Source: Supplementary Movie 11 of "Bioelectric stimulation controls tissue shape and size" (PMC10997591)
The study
The authors apply direct-current electric fields to epithelial tissues in a perfused bioreactor, mainly hollow 3D cysts of MDCK-II canine kidney cells, and film how the tissues respond. They also use flat MDCK monolayers to study cell migration in a field (electrotaxis).

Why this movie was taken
It is a 2D test of a drug also used on the cysts. An MDCK monolayer was treated with 50 µM LY294002, an inhibitor of PI3K, a kinase involved in electrotaxis; the drug was given for 60 min before assembly and kept in the perfusion medium. Monolayers were seeded as 5 × 5 mm patches and grown to confluency. The view is one wide strip of 5x transmitted light, with no fluorescent marker; the dark areas at the far left and right lie outside the tissue. One frame every 10 min, with clock and field state printed (0 to 480 min). The methods give 1 h without field, then 4 h at 9 mA; the field is off again in the last frame. When on, the field is marked "Field ->" (anode left, cathode right). Scale bar 500 µm.

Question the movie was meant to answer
How do the cells and the two edges of a PI3K-inhibited monolayer behave before, during and after the field?

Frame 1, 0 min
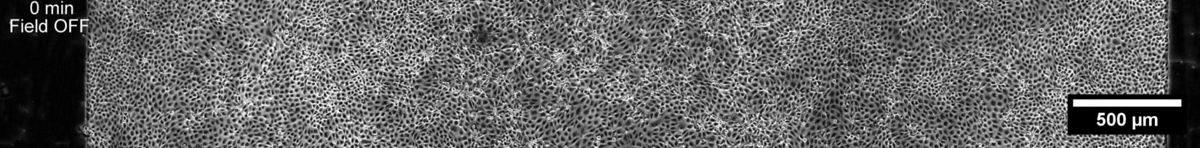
This MDCK monolayer is a sheet of kidney epithelial cells held together by cadherin-based junctions, anchored to the substrate through integrins and able to crawl with actin-rich protrusions. Inside the sheet every cell is hemmed in by neighbours, whereas cells at the two borders face open substrate and would normally send out lamellipodia and lead outward spreading. In other work, MDCK sheets in a direct-current field migrate collectively toward the cathode, here the right; membrane proteins redistributing in the field, or ion transport, are proposed to bias PI3K, whose lipid product PIP3 helps direct Rac-driven protrusion. LY294002 blocks PI3K (and also hits mTOR and some other kinases), so the test is whether directed migration, edge advance, or both need this pathway.

Before the field, the tissue is confluent and shows no obvious common cell orientation, with small, closely packed cells throughout and some patchiness in contrast that probably reflects cell height or density. It still spans about 5 mm, its seeded width, so the borders have hardly spread. In the close-up the anode-facing edge is nearly straight and lacks leader-cell fingers; only one small group of cells bulges outward. Whether the drug or simply the early time keeps it so quiet cannot be told from one frame.

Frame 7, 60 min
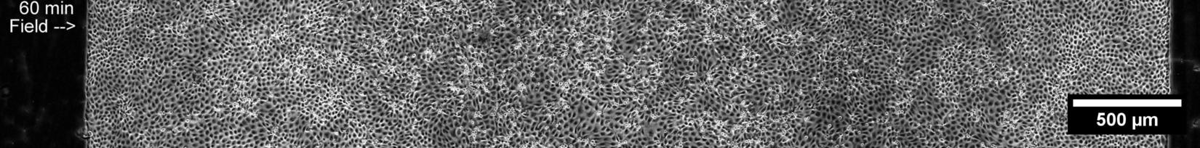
Over this field-free hour the cells keep shifting and changing shape inside the sheet, but the tissue as a whole goes nowhere. In the interior, small groups elongate, squeeze together or loosen, while crowded patches and neighbouring islands of larger cells stay roughly in place, and patches drifting toward one border are about as common as patches drifting toward the other. Actomyosin contraction and junction remodelling, with some residual protrusion, probably drive this jostling; PI3K inhibition has evidently not frozen the cells.

Both borders remain nearly straight and move by less than a cell width, about 1 µm outward at the anode-facing side and 7 µm at the cathode-facing side, without leader-cell fingers. Weakened PI3K-dependent protrusion could explain this quiet, but so could an ordinary start: in other work, untreated MDCK borders freed from a stencil begin at only about 4 µm/h and reach about 11 µm/h after 8 h (PMC4831833). There is no untreated control in this movie.

The field marker has just come on at 60 min, so this frame still serves as the baseline: little spreading and no evident bias toward either electrode.

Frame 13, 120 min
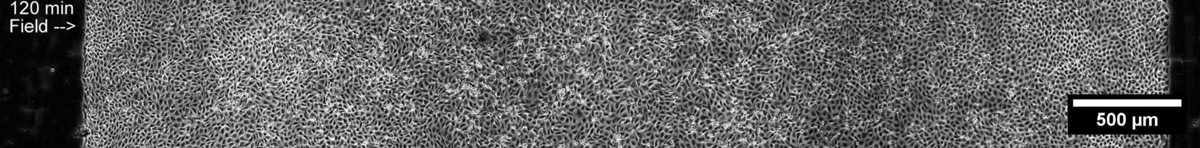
In the first hour of field, the PI3K-inhibited sheet starts to migrate collectively toward the anode, opposite to the cathode-ward travel of an untreated MDCK sheet in the same study. Within about 20 min of switch-on nearly all patches of cells drift this way, reaching about 30 µm/h by 100 min across the cathode-side half but only about 10–18 µm/h across most of the anode-side half. Marks on the bare substrate stay still, so the tissue itself is moving. Cells just inside the cathode-facing border travel inward too and the border withdraws by roughly 12 µm, while the anode-facing border creeps outward by a similar amount and roughens slightly, without leader fingers.

Direction sensing therefore survives the drug, with its sign apparently reversed. In fish keratocytes, PI3K inhibition can likewise redirect cells to the anode; perhaps losing PIP3-guided protrusion here lets a rival polarity cue, such as Rho and myosin, set the front.

The cells also change shape. Behind the anode-facing border, rounded cobblestone cells become narrow and angular from about 80–90 min, in mixed orientations, whereas those near the cathode-facing border elongate only slightly. Because the faster-moving half deforms less, the shape change is not simply a sign of speed; remodelled junctions, altered cell height or volume, or local focus could contribute.

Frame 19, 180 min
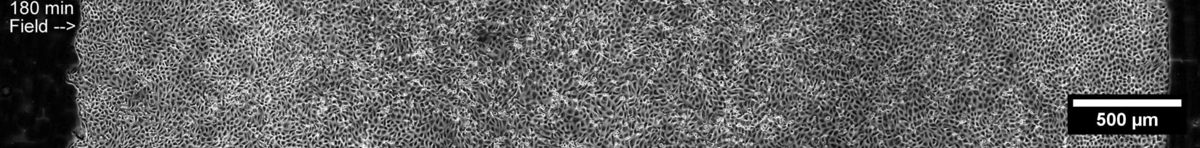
In this second hour of field, collective migration toward the anode continues and now shows at the leading border. Cells in the cathode-side half keep travelling at about 25–35 µm/h, from near the cathode-facing border to the middle of the sheet. Much of the anode-side half, from roughly 0.3 to 1.5 mm behind its border, has slowed to 10 µm/h or less, so cells arriving from the cathode side run into slower neighbours. The dark patch inside the anode half stays put while cells drift past it at about 15 µm/h, so it is not part of the tissue and cannot report transport.

Most of the anode-facing border advances roughly 20–40 µm, unevenly. A small bump grows into a multicellular finger whose tip gains about 70 µm, fastest around 140–160 min. Border cells stretch along its flanks in smooth arcs, probably under tension from contractile actomyosin cables, while cells at the tip probably pull through integrin adhesions. Because slow tissue separates this border from the moving bulk, the edge cells are probably crawling rather than being pushed.

The cathode-facing border itself barely moves and its cells stay fairly rounded. Cells a few cell widths inside still leave it at about 10–20 µm/h, so outward spreading or adhesion at the margin probably opposes the field-directed pull.

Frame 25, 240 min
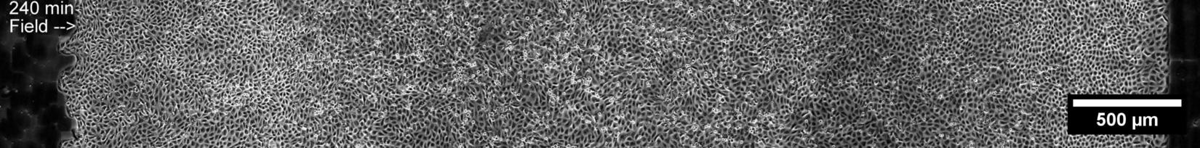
Anode-directed migration reaches its fastest in this third hour of field: essentially every patch in the cathode-side half travels toward the anode, mostly at 35–50 µm/h, while much of the anode-side half still creeps at 10 µm/h or less. The motion therefore spans millimetres of tissue but is not uniform, perhaps because crowding and jamming slow the cells ahead.

At the leading, anode-facing border the lead passes from one finger to several lobes. The original finger's tip gains about 40 µm, fastest at first and then slowing, while its base fills with cells until it becomes a broad, rounded lobe. From about 200 min a neighbouring group pushes out roughly 80 µm and nearly catches up. The notch between them gains only about 15–20 µm and keeps a smooth, concave rim, as expected if an actomyosin cable holds it taut while crawling cells pull on either side.

The cathode-facing border now behaves as a trailing edge. It slips back only about 5 µm although cells 100–500 µm inside leave at 30–40 µm/h, so cells next to it become larger and less crowded as the tissue stretches between a margin that holds and a bulk that leaves. Sustained anode-ward migration with the drug present indicates reversed electrotaxis rather than lost electrotaxis.

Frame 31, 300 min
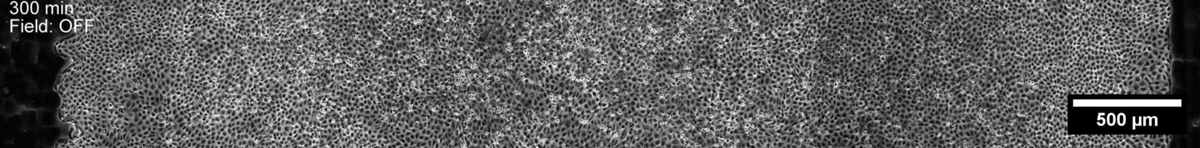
With the field off, the bulk of the sheet brakes quickly, so its anode-ward migration depended on the field. The printed clock already reads OFF at 250 min, meaning about 3 h of field, not 4 h. Speed in the cathode-side half falls from about 46 µm/h to 16 µm/h by 270 min and about 9 µm/h by 300 min; cells in the middle of the anode-side half drift back slightly toward the cathode, probably as strained tissue recoils.

Cells within about 150 µm of the cathode-facing border turn round and move outward, and the border, which slips back until about 260 min, regains roughly 15 µm. In other work, cells at the trailing edge of untreated MDCK sheets make the same U-turn within 30 min of the field stopping (PMC8962779); here the reversed migration makes the cathode-facing side the trailing one. The anode-facing border keeps its lobes but gains only about 10–20 µm, much less than before.

Cell shape relaxes too: deep in the anode side, narrow, angular cells are common at 250 min, become rounder by 260–270 min and form a mostly cobblestone sheet by 300 min. With the drug presumably still present, this recovery points to the field, though current-induced heating or ion changes could contribute. One cell behind the anode-facing border rounds up into a bright ring by about 290 min; division and extrusion cannot be separated yet.

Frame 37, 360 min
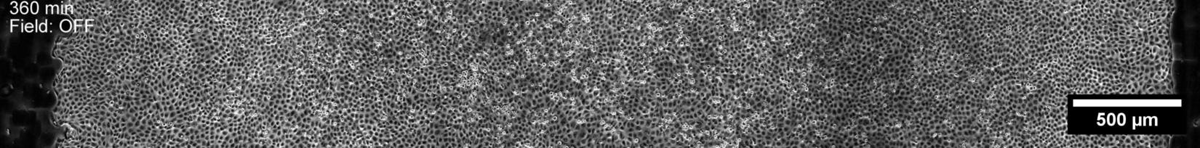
The sheet now spreads from both borders, so the field-driven flow is giving way to ordinary outward migration. Cells within about 250 µm of the cathode-facing border move outward at roughly 15–30 µm/h and the border gains about 14 µm, its largest field-free advance so far alongside the previous hour's. On the opposite side, cells within several hundred micrometres of the anode-facing border move outward at about 10–20 µm/h. Between these zones, only a slow drift remains, a few micrometres per hour toward the anode in the cathode-side half, perhaps a fading memory of the field.

The anode-facing border advances mainly by evening itself out rather than sending lobes further ahead. The leading lobe's tip gains only about 5 µm, whereas its neighbour gains roughly 25–35 µm. The notches between lobes advance about 20–40 µm, and the deepest changes from a sharp V to a smooth arc. This pattern fits tension in a contractile actomyosin rim pulling concave stretches forward, aided by cells crawling in from the flanks, although neither actin nor myosin is labelled. Further inside, cells stay cobblestoned. The anode-facing border still gains more, about 26 µm, but the difference between borders is shrinking now that the field is gone.

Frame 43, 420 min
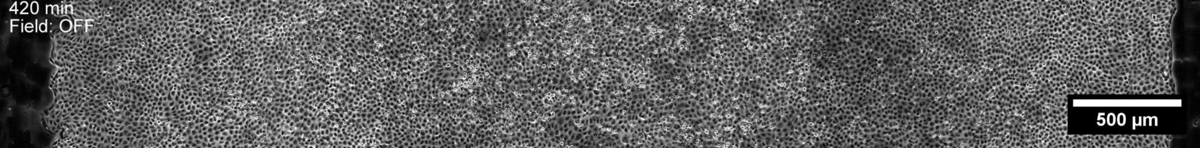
The zones of outward migration widen into the sheet from both borders almost three hours after the field ended. On the cathode side, cells up to about 450 µm inside now move outward, fastest at 30 µm/h some 250 µm in, yet the border itself gains only about 5 µm; cells therefore catch up with a slow margin and the thinned tissue there fills in. On the anode side the outward-moving zone is at least as deep. In other work, such inward-travelling waves of outward migration run at about 100 µm/h in MDCK sheets after a field stops (PMC8962779), and the spread here is of that order.

The anode-facing border keeps advancing at about 25 µm/h, roughly half its rate late in the field, so spreading without a field accounts for part of its progress but not its peak. The lower lobe now leads, its front gaining about 40 µm with flank cells stretched along its rim, whereas the middle lobe gains only 10–15 µm and stalls after about 390 min. The middle bay stays a smooth arc, consistent with a tensed rim; the upper bay narrows into a V, where cells crawling in from the sides probably matter more.

The cell that rounded up near 290 min is still round, which argues against a simple mitosis and leaves extrusion or a dying cell more likely.

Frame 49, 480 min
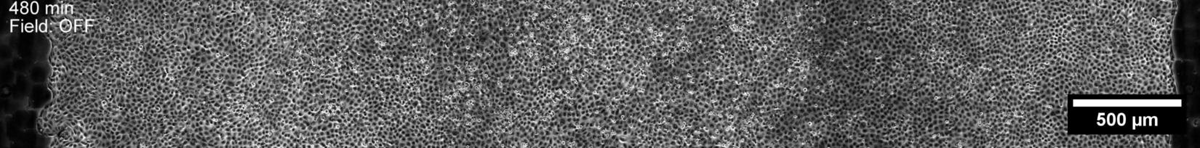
Outward migration keeps spreading deeper into the sheet, while the cathode-facing border itself almost stops. That border gains only about 2–3 µm in the hour, with no fingers, and cells within 100 µm of it slow to about 7 µm/h; cells 350–450 µm inside now move outward fastest, at about 25 µm/h. The moving zone has therefore travelled inward since the field ended, and cells pack up behind a margin that holds. Border cells lie thin and parallel to the rim, which keeps its shallow concave arcs, as expected of cells under tension along an actomyosin cable.

At the anode-facing border, the lower lobe still leads, its tip gaining roughly 20–30 µm and broadening, while the border as a whole gains about 14 µm. Cells up to several hundred micrometres behind it move outward with it at about 15 µm/h. The centre of the sheet shows little net travel.

Overall, the PI3K-inhibited sheet migrated toward the anode while the field was on, braked within tens of minutes of its end, and then spread outward at both sides. The timing ties the bulk migration to the field. The continued advance of the anode-facing border afterwards is better read as outward spreading, perhaps helped by lobes built during the field, than as lasting electrotaxis.

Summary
MDCK cells form a junction-linked sheet in which interior cells are confined and edge cells can crawl onto free substrate. LY294002 should weaken PI3K signalling, which helps orient Rac-driven protrusion; neither was imaged.

From 0 to 60 min, interior cells jostled without shared direction and both borders stayed nearly straight. Within about 20 min of switch-on at 60 min, the sheet began migrating toward the anode. The cathode-side half moved at about 25–35 µm/h and then 35–50 µm/h in the third hour, while the anode-side half moved more slowly and its cells became narrow and angular. The anode-facing border advanced about 100 µm by 240 min, in multicellular lobes from about 120 min; the cathode-facing border slipped back about 15 µm and its neighbouring cells spread out.

The printed clock shows OFF by 250 min, so the field lasted about 3 h, not 4 h. The bulk braked to about a third of its speed by 270 min, cells rounded up by 300 min, and cells near the cathode-facing border turned outward. By 480 min the anode-facing border had gained about 180 µm in all, and the cathode-facing border had moved out about 35 µm from its low point.

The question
The movie answers the question clearly. Before the field (0–60 min), PI3K-inhibited cells shuffled locally and both edges were quiet. During it (60–240 min), cells across the sheet migrated toward the anode, with the anode-facing edge leading in lobes and the cathode-facing edge trailing (compare 60, 120 and 240 min). Afterwards (250–480 min), bulk migration faded within tens of minutes and both sides spread outward. An untreated MDCK sheet under the same current in the same study moved toward the cathode instead, at up to about 28 µm/h. This is reversed rather than lost electrotaxis. That sheet was a different preparation with domes, and LY294002 hits other kinases, so the reversal belongs to the drug more surely than to PI3K itself.

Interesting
First, the drug left field sensing intact but flipped its direction. A PI3K-dependent cathode-directed pathway may normally override a weaker anode-directed one, perhaps Rho and myosin. I am confident of the reversal and unsure of the mechanism. A more selective PI3K inhibitor, a dose series, a PIP3 reporter, Rho-kinase inhibition and reversed polarity would test it.

Second, migration was uneven: the cathode-side half travelled fast while the anode-side half slowed and its cells narrowed. Crowding may jam the cells ahead, or ion flux and volume may differ across the sheet. I am fairly confident of the pattern, not its cause. Nuclear labels for density, membrane z-stacks and traction microscopy would separate these.

Third, after the field, outward migration spread inward from both borders by hundreds of micrometres, like the inward waves seen in untreated sheets (PMC8962779). Boundary mechanics therefore seem to survive the drug; I am moderately confident. Field-free drug-treated sheets and laser cuts of the contractile rims would test this.

